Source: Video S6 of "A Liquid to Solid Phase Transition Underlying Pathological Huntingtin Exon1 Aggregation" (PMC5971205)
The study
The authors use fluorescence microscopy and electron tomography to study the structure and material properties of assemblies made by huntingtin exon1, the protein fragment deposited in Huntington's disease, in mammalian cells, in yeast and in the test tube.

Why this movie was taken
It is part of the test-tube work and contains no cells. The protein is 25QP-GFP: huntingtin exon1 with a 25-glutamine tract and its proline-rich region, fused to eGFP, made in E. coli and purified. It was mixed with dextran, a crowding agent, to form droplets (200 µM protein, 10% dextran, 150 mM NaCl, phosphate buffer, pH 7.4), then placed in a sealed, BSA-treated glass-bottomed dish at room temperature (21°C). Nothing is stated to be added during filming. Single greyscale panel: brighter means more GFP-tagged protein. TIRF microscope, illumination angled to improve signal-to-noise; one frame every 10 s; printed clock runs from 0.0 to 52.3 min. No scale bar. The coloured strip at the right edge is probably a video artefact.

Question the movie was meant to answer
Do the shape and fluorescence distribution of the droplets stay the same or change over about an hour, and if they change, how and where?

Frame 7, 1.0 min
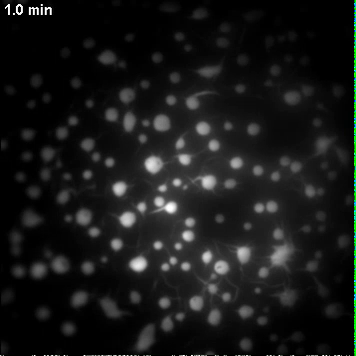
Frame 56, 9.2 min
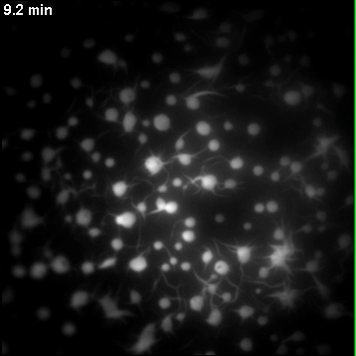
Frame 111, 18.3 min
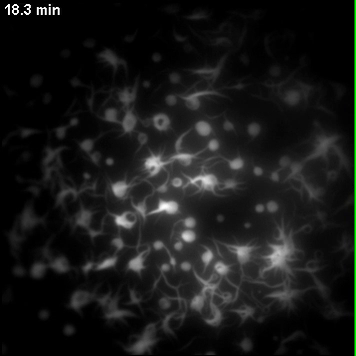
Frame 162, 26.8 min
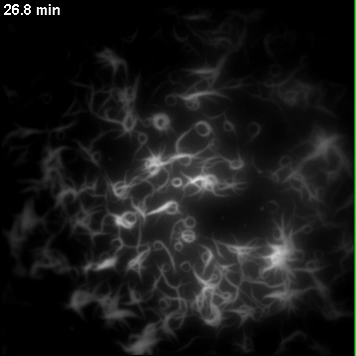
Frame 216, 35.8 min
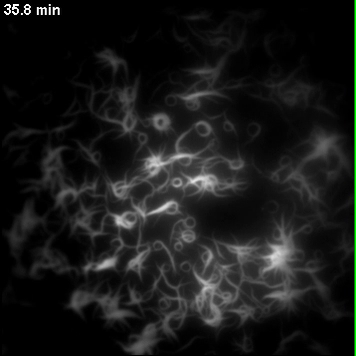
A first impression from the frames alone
Two kinds of ring: early thick-walled annuli and late thin hoops. Seen: the large upper-central droplet is filled at frame 72 and has a small central hole inside a thick wall by frame 81. The small droplet becomes a bright ring around frames 99-111. Both keep thick, bright walls to the end, and the large one carries short spikes. Many other droplets stay filled until about frame 117-126, then pale to thin, dim hoops by frames 144-162. Inference: the early rings open while the solution still sustains neighbouring droplets, so simple dissolution does not explain them. The dense phase may be drawn outward onto a converting rim, opening a central void. The late hoops may be only a thin skin or residue left when the liquid dissolves. One final shape, a ring, could therefore come from two routes.

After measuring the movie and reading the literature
Huntingtin droplets hollow early or late, in series
In one film of huntingtin droplets hardening, 19 droplets that left rings hollowed out at widely spread times, and those that hollowed earlier tended to keep more of their protein, a graded series that does not need two separate kinds of ring.

Droplets of tagged huntingtin exon1 turn into fibres and hollow rings in this film. The first reader proposed early thick rings and late thin rings, made by two routes. One film without z-stacks, amyloid dye or labelled dextran cannot test the cause, and neither other movie opened can repeat the measurement.

The early ring is real. The large upper droplet shows an off-centre pit at frame 72-75 and an open hole by 81-90. Its centre falls from 119 to 78 between frames 69 and 99 while its wall stays near 110. Nine droplets that later vanish still had a median 83% of their brightness at frame 90, though they were already fading. Completed dissolution therefore does not explain this hole. Drift and net brightness change are negligible.

The second example is weaker. The small central ring is bright, but its 3.5 px wall equals the thinnest hoops.

Across 19 rings, hollowing begins anywhere from frame 78 to 141. Neither timing nor retention prefers two groups; wall width does, but it partly follows droplet size. This meets part of the reader's own refutation test, with limited power.

A gradient survives. Earlier hollowing goes with more signal kept: rho -0.72 in 19 rings and -0.60 in equal windows for 16. Using only each ring's weakest sectors, to exclude neighbouring fibres, it is -0.70, and -0.64 without the large early droplet. Allowing for local brightening leaves -0.71; the strictest subset of 13 still gives -0.63, p=0.03. Exceptions exist: the second droplet to hollow keeps only about 66%.

Mechanism is inferred. Late hoops gain little or nothing as their cores fade (6 of 8 below 0.02), so they look unmasked. Only 2 of 19 rings show substantial outward gain; in the large droplet it is one-sided, which fits spike growth better than an even rim. The best account is that edge solids form to differing extents: some droplets fix their own protein, others are drained, probably by fibres elsewhere. A contact-area hole remains possible.

The paper reports hollowing by depletion and hidden edge rings. Fig. 7A is cropped from this movie and shows only late hoops; Figs S6 and S7 show no rings. The nearest paper opened, on hnRNPA1, already describes rims that grow into starbursts and fibrils fed by dissolving droplets. What remains new is the graded link between hollowing time and protein kept: modest, from one field, with hand-picked rings.

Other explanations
1. Two separate mechanisms, early internal collapse and late dissolution (15-20%). For: droplet 25 has a local off-centre pit, about 93% median retention and a 14-frame lead; wall width alone prefers two groups. Against: the correlation survives dropping droplet 25; no two-group fit is favoured for timing or retention. With n=16 a small second class cannot be excluded.

2. Size and optics alone (10%). For: wall width scales with size; small rings are near the blur limit. Against: hollowing time does not depend on size (rho -0.09), and 2 large late droplets have thin walls.

3. Contact-area effect: a droplet leaves the glass at one spot, giving a hole in a shallow illuminated layer (about 10%). For: TIRF-type illumination, one plane, a local pit. Against: graded retention and permanent holes. Not excluded without z-stacks.

4. Fibres entering the aperture create the trend (<5%). Earlier-hollowing droplets do have more local brightening (rho -0.53), but the trend survives its removal (partial -0.71).

5. Bleaching or focus drift (<3%). Against: flat mean, small drift, asynchronous hollowing.

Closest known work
Nearest: PMC10533390 (passages read). hnRNPA1-domain condensates form a protein-rich, amyloid-dye-positive rim that grows into starbursts, and fibrils can recruit monomer from the dilute phase or dissolving smaller droplets. Same: edge conversion and draining of other droplets. Differs: no per-droplet hollowing series in the passages read.

PMC5971205 (source, passages read): same droplets, hollowing by depletion, hidden edge rings. Differs: no per-droplet timing or retention.

PMC11288893 (passages read): aged FUS droplets have a solid crust round a liquid interior, over weeks to months.

PMC10825056 (passages read): RFP-tagged huntingtin exon1 droplets become irregular with rods; untagged protein did not form droplets. No hollowing in passages read.

PMC10275875 (abstract only): vacuoles in DNA droplets under enzyme cleavage; different cause.

Left as new: only the graded link between hollowing time and protein kept, 19 rings, one film.

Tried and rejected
Two clean ring classes: not favoured for timing or retention, but favoured for wall FWHM. 'Thick' wall for the small central ring: rejected, 3.5 px equals thin hoops. Size as driver of hollowing time: rejected (rho -0.09). Wall width as independent marker of timing: not robust after size correction (permutation p=0.33). Symmetrical rim growth in droplet 25: rejected, weakest three sectors gain 0. Fibre encroachment as the source of the trend: rejected as sole cause, not excluded for droplet 12 alone. Zero wall gain for every late hoop: too strong, 2 of 8 have small gains. Limits: rings picked by eye; droplets 1, 43, 88 have unreliable outer widths; 130 and 136 may be black-clipped; display intensities assumed linear; droplets share one field and may not be independent.

